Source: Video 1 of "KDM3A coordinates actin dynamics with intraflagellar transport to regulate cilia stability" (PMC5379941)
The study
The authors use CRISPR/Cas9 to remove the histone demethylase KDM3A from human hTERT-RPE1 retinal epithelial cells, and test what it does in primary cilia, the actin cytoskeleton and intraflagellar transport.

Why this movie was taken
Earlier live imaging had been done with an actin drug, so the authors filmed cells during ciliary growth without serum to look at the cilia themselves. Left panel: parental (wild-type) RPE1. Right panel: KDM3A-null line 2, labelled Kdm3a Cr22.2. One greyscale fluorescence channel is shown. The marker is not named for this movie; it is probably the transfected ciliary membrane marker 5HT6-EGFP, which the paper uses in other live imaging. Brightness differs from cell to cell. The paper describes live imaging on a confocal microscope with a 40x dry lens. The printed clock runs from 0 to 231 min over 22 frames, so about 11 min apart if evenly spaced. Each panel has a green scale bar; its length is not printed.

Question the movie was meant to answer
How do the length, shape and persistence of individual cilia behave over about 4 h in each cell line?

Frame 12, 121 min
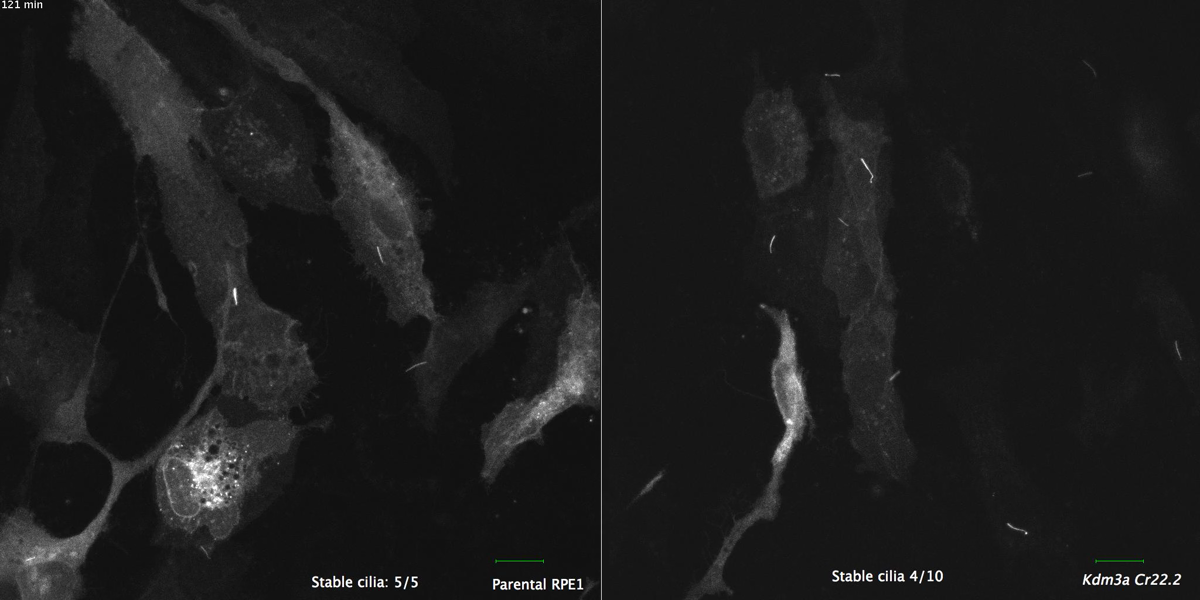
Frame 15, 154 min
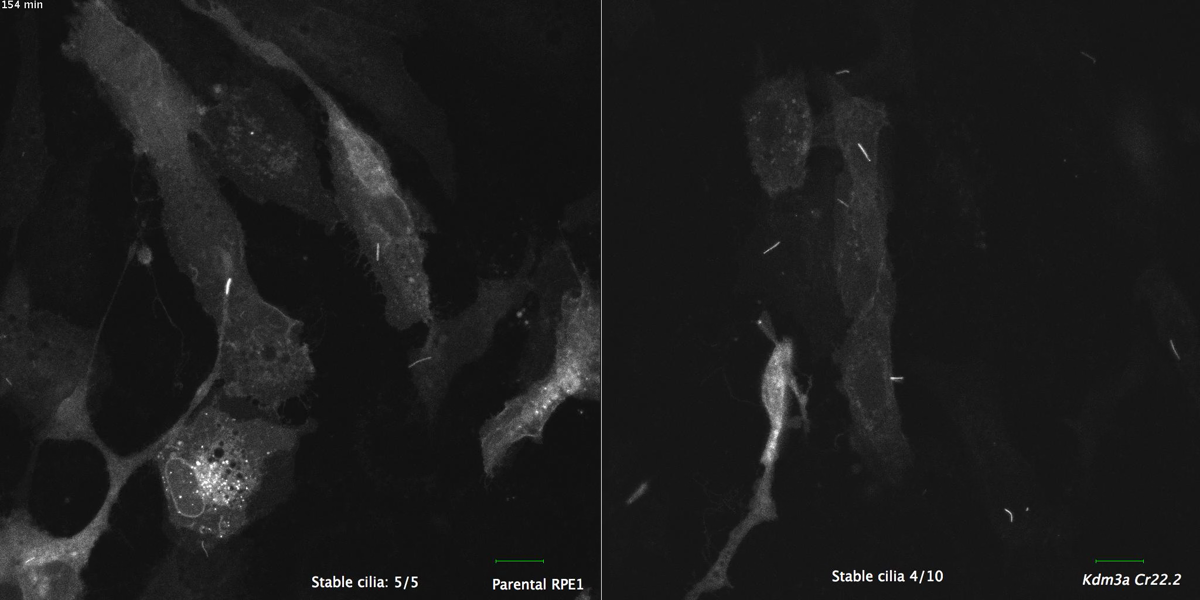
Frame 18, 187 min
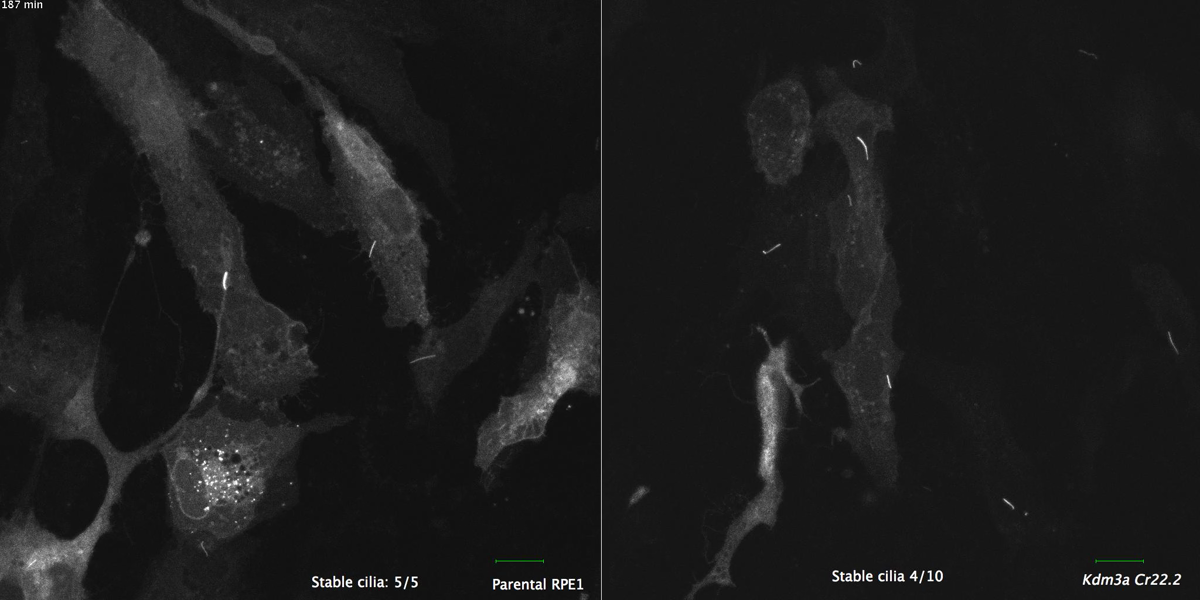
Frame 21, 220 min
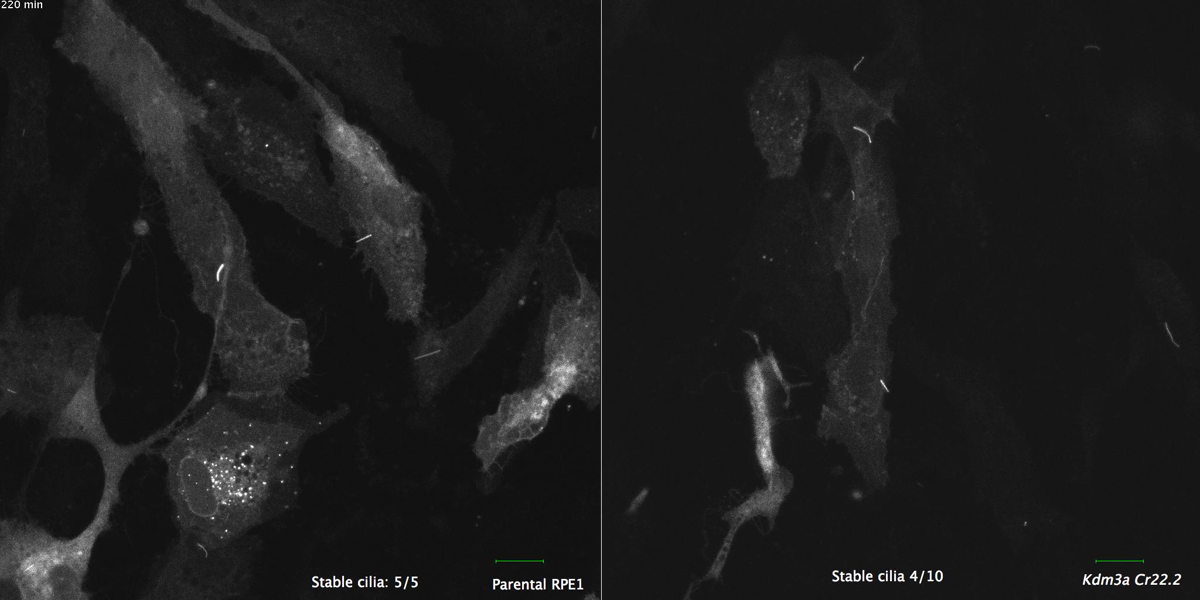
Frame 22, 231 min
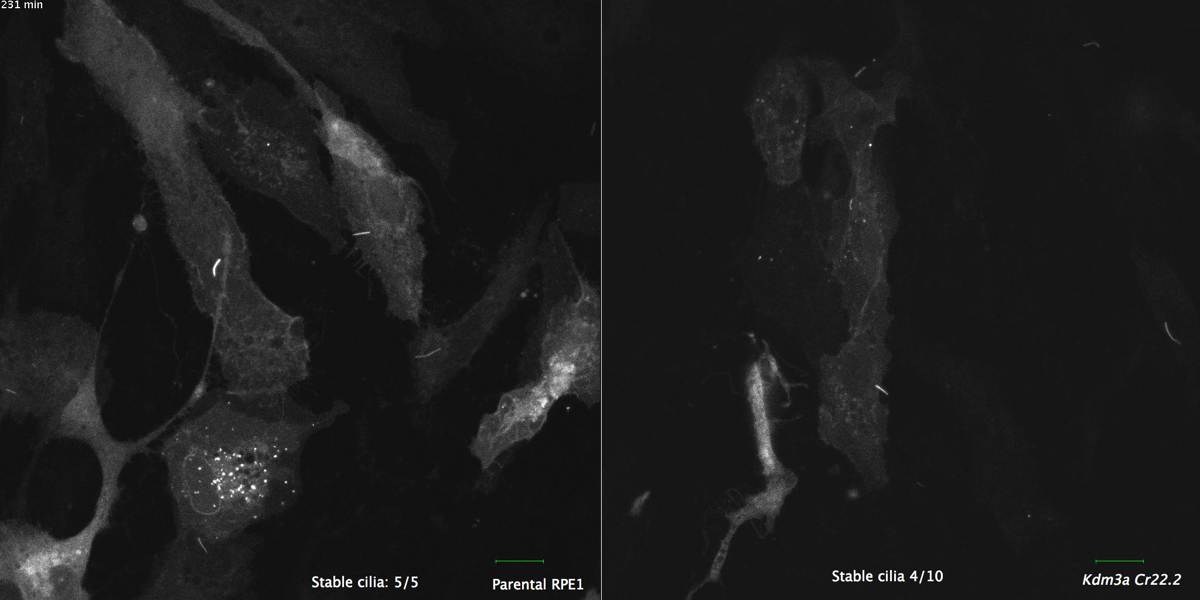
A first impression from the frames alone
A bright spot forms at the folded end before the shaft vanishes, and the remnant dot sits at the same place. Seen: the cilium is a straight rod at 176 min. At 187 min it folds sharply at one end, and that end carries a bright spot. At 198 min the shaft is gone. A bright dot remains at nearly the same place as that folded end, and a faint curved thread lies near the opposite end of the former shaft. By 209 min only the dot is clear, and at 220-231 min there are two weak dots. Inference: this order (fold, local membrane accumulation, loss) suggests failure at a defined site, with the spot as a retained base or pinched-off swelling and the thread as the severed shaft or a drawn-out membrane tube. Slow tip-first shortening would not leave material at both ends. The notes report the loss but not this match in position. It could show where a null cilium breaks.

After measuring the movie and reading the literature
Cilium vanishes abruptly, leaving a dot behind
In one cell lacking KDM3A, a primary cilium folded and brightened at one end, lost its whole shaft within one 11-minute interval, and left a bright dot exactly where that end had been.

What could not be tested comes first. The movie has one membrane marker, about 11 min between frames, and no base, axoneme or nuclear label. It cannot show which end is the tip, what cut or removed the shaft, or why. I did not count bright ends and outcomes over every cilium.

What is seen is real. In one KDM3A-null cell a cilium lengthens from about 5 to 9 µm and is lost between 187 and 198 min. At 187 min one end is folded and bright. At 198 min the shaft is gone and a bright dot lies 1 px from that end; a chance match is about 1-2%, computed afterwards. The rest-of-shaft signal falls from 2965 to 746 and 283 while the site keeps 1627, 1346 and 1334. Two later dots have about the same combined signal, which suggests a split. Other cilia stay bright, so focus is an unlikely cause.

The interpretation holds only in part. Of three null losses followed, two left a dot within 3 px of a former end and the third left dots 5-6 px away. Only one showed the full order of bright fold, loss and dot. Folds were harmless at other times. The end's slight brightening before 187 min is within earlier variation, one bright-ended null cilium survived, and the middle cilium had no clear bead before loss. So a predictive break site is not established.

The folded end moves more and is usually dimmer, so I take it as the tip; a retained base remains possible. The thread is real but in one frame. It is over twice the cilium's length and follows half of a nucleus-sized oval, so a cell or nuclear membrane edge is likelier than a severed shaft. Against this, the oval's other half is unclear and the timing is unexplained. The weak spot near the other end is not distinct from vesicles.

Nor is it shown to be peculiar to the mutant. The five counted wild-type cilia persist in this movie, but in Video 4, under serum, one of three wild-type cilia followed became a bright lasting dot that split.

The source paper already reports elongation, fragmentation and bulge shedding, citing this movie, and is the nearest known work; similar tip release, fragments and abrupt loss are published elsewhere. What remains new is one well-resolved position match: a modest new case of a known kind.

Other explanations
1. Dot is retained base or ciliary pocket, not tip (about 25%). For: stays put 11 min, then two dots; a wild-type rod in Video 4 collapses to a lasting dot that splits, its end also unidentified. Against: mobility and taper.
2. Shaft tilted or out of focus (about 5%). Against: no rod returns in three later frames, other rods unchanged, live analysis used maximum-intensity projections (z-range not given).
3. Chance vesicle: unlikely for the bright dot (1-2%, post hoc); quite possible for the weak opposite-end spot.
4. Thread is severed shaft or drawn-out tube (about 15%). For: appears only in the loss frame, passes within 2 px of the former upper end, carries two spots. Against: over twice the cilium's length and follows half a nucleus-sized oval. A nuclear or other cell membrane edge fits better, but the right half is not separable from background and why it shows in one frame is unexplained.
5. Light damage: untested; two cilia failed in the same interval and a third in the last.

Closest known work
Nearest: PMC5379941 (source; passages, three figures, supplement text opened): this movie, with elongation, bulges, fragmentation and shedding reported. Left as new: only the position match between folded bright end and remnant in one cilium.
PMC12324684 (CCDC66; passages opened): live IMCD3 cilia shed tip vesicles and fragments (66.5% vs under 15.5% in controls). Same kind; different gene and cell line.
PMC6699714 (passages opened): instant whole-cilium shedding. Same abruptness; there the shed piece drifts away, here a dot stays.
PMC8789910 (passages opened): 5HT6-marked cilia swell, then a tip vesicle leaves. Same swelling then fission; shortened cilium survives there.
PMC6219037 (passages opened): glioma cilia lose tips and longer pieces that break into smaller vesicles. Same later splitting; Arl13b marker.
PMC11724091 (search abstract only): actin-dependent ectocytosis in BBSome-deficient cells.

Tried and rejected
- Focus or illumination drop at frame 19: rejected.
- Fold as sign of imminent loss: rejected.
- Bead forming from 154 min, as in my first draft: withdrawn; ratios 1.1-1.3 lie within earlier variation, and bright ends are neither sufficient nor shown necessary.
- Thread as severed shaft: disfavoured, not excluded.
- Material at both ends: weak; the second spot resembles ordinary vesicles, and in the middle cell two nearby spots (542, 469) are brighter than the base-side one (400).
- Null-specific manner of loss: not supported, 1 of 3 wild-type rods followed in Video 4 ended as a bright lasting dot; its loss spans a blank frame 5 at serum return.
- A check failed with a code error; repeated as a check.
- Not done: a count of bright ends and outcomes over every cilium (the tool budget was nearly spent).

